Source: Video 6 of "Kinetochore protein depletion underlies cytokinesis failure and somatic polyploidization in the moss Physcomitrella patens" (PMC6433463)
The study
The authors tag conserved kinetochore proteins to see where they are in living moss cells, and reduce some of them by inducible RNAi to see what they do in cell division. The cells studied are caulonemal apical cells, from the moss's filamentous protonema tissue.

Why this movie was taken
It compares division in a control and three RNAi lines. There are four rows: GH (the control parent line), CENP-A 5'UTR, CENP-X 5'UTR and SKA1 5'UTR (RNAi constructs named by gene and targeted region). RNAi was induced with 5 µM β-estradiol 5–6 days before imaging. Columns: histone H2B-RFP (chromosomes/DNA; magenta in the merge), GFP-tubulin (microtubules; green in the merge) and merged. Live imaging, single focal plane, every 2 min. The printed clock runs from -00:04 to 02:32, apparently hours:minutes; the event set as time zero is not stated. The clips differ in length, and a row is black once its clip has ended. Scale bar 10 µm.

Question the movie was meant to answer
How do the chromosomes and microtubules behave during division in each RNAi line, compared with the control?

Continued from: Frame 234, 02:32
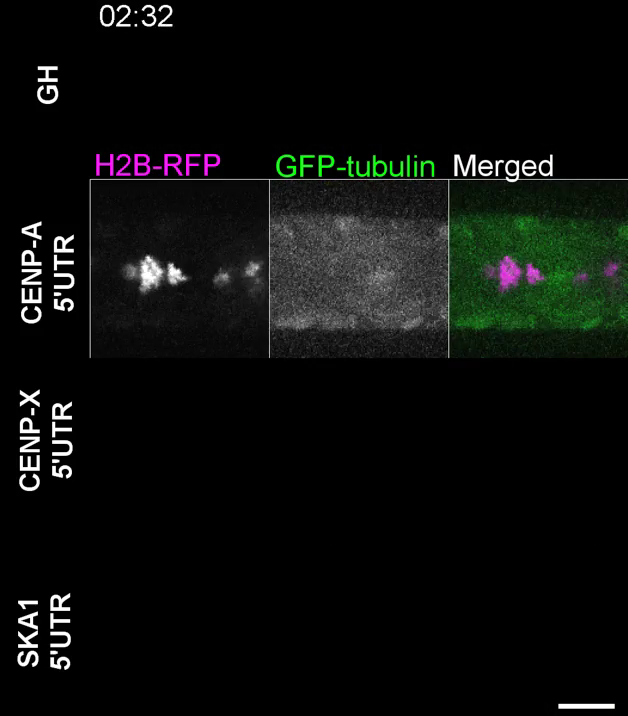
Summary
Moss tip cells divide with a spindle built without centrosomes. Kinetochores couple chromosomes to its microtubules, and unattached kinetochores normally delay anaphase through the spindle checkpoint. All four cells enter mitosis around 00:00, form bipolar spindles and gather their chromosomes by about 00:12. The control cell separates its sisters at 00:14–00:16, cleanly and within minutes. The SKA1 cell recovers its misaligned chromosomes by 00:28, enters anaphase at 00:32–00:34, separates more slowly with lagging chromatin at 00:36–00:38, and starts a phragmoplast-like array by 00:40. The CENP-X cell repeatedly loosens and tidies its plate for about 100 minutes, loses chromosomes from 01:34, and disperses its plate by 01:52. Its chromatin rounds into scattered bodies, probably micronuclei, by 02:12. The CENP-A cell sheds chromosomes from 00:08 and keeps a plate-like core, with a changing cloud of strays, until about 01:40. Its spindle collapses at 01:54–01:58 as the core shrinks, chromatin gathers in groups on both sides by 02:12, and the centre clears slowly and unequally by 02:32.

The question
The movie answers this partly. In each RNAi cell, the bipolar spindle forms but chromosomes are held or shared out poorly, and mitosis lasts longer than in the control. The SKA1 cell is mildest: delay and brief laggards (00:20–00:40). The authors report in another movie that laggards lasting 4 minutes or less do not prevent cytokinesis, so this cell probably went on to divide. The CENP-X cell holds a plate for long (01:02), then exits into scattered bodies (01:54–02:12). The CENP-A cell is worst, with chromosomes off the plate at 00:20, widespread at 01:02 and 02:02, and unevenly divided at 02:32. One cell per line, one focal plane and no measure of depletion mean that frequency, ranking and specificity remain unproven. Checkpoint arrest is inferred, and completed cytokinesis is never shown in any row. CENP-X may act indirectly: its partner CENP-S forms no visible mitotic kinetochore dots in another movie of this study.

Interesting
1. The CENP-A cell's central plate swells to about 6 µm and tightens again (00:38–00:54), then persists for about 45 minutes while bodies come and go around it. Either weak kinetochores release and recapture microtubules, or cohesion fatigue frees single chromatids around a lasting core, as in human cells held in metaphase (PMC3149067). The persistence is clear; the cause is open. Tagged kinetochores and sister centromeres, imaged in 3D, would separate the two.

2. The CENP-A spindle collapses within about four minutes (01:54–01:58) while chromosomes are still condensed and undivided, and they then spread over at least 30 µm. I think this marks slippage out of mitosis rather than continued arrest, with moderate confidence. What moves the strays beyond the spindle is a guess: motors on chromosome arms, other microtubules or cytoplasmic flow. A cyclin B or checkpoint-protein reporter would test the exit, and actin or microtubule drugs the movement.

3. In the CENP-X cell, a compact microtubule mass turns across the cell as chromatin scatters (01:52–02:10), but narrows from about 9 to 6 µm instead of widening. The CENP-A midzone patch also stays about 5 µm across. Other movies of this study show the same contrast: control phragmoplasts widen to the cell sides, while cells with persistent laggards keep a narrow array and fail cytokinesis. Chromatin left in the midzone may block expansion, or two well-placed daughter nuclei may be needed. Confidence in failure is moderate, since a cell plate could be out of plane. Cell-plate dye with longer 3D imaging, plus counts of multinucleate cells, would test it.

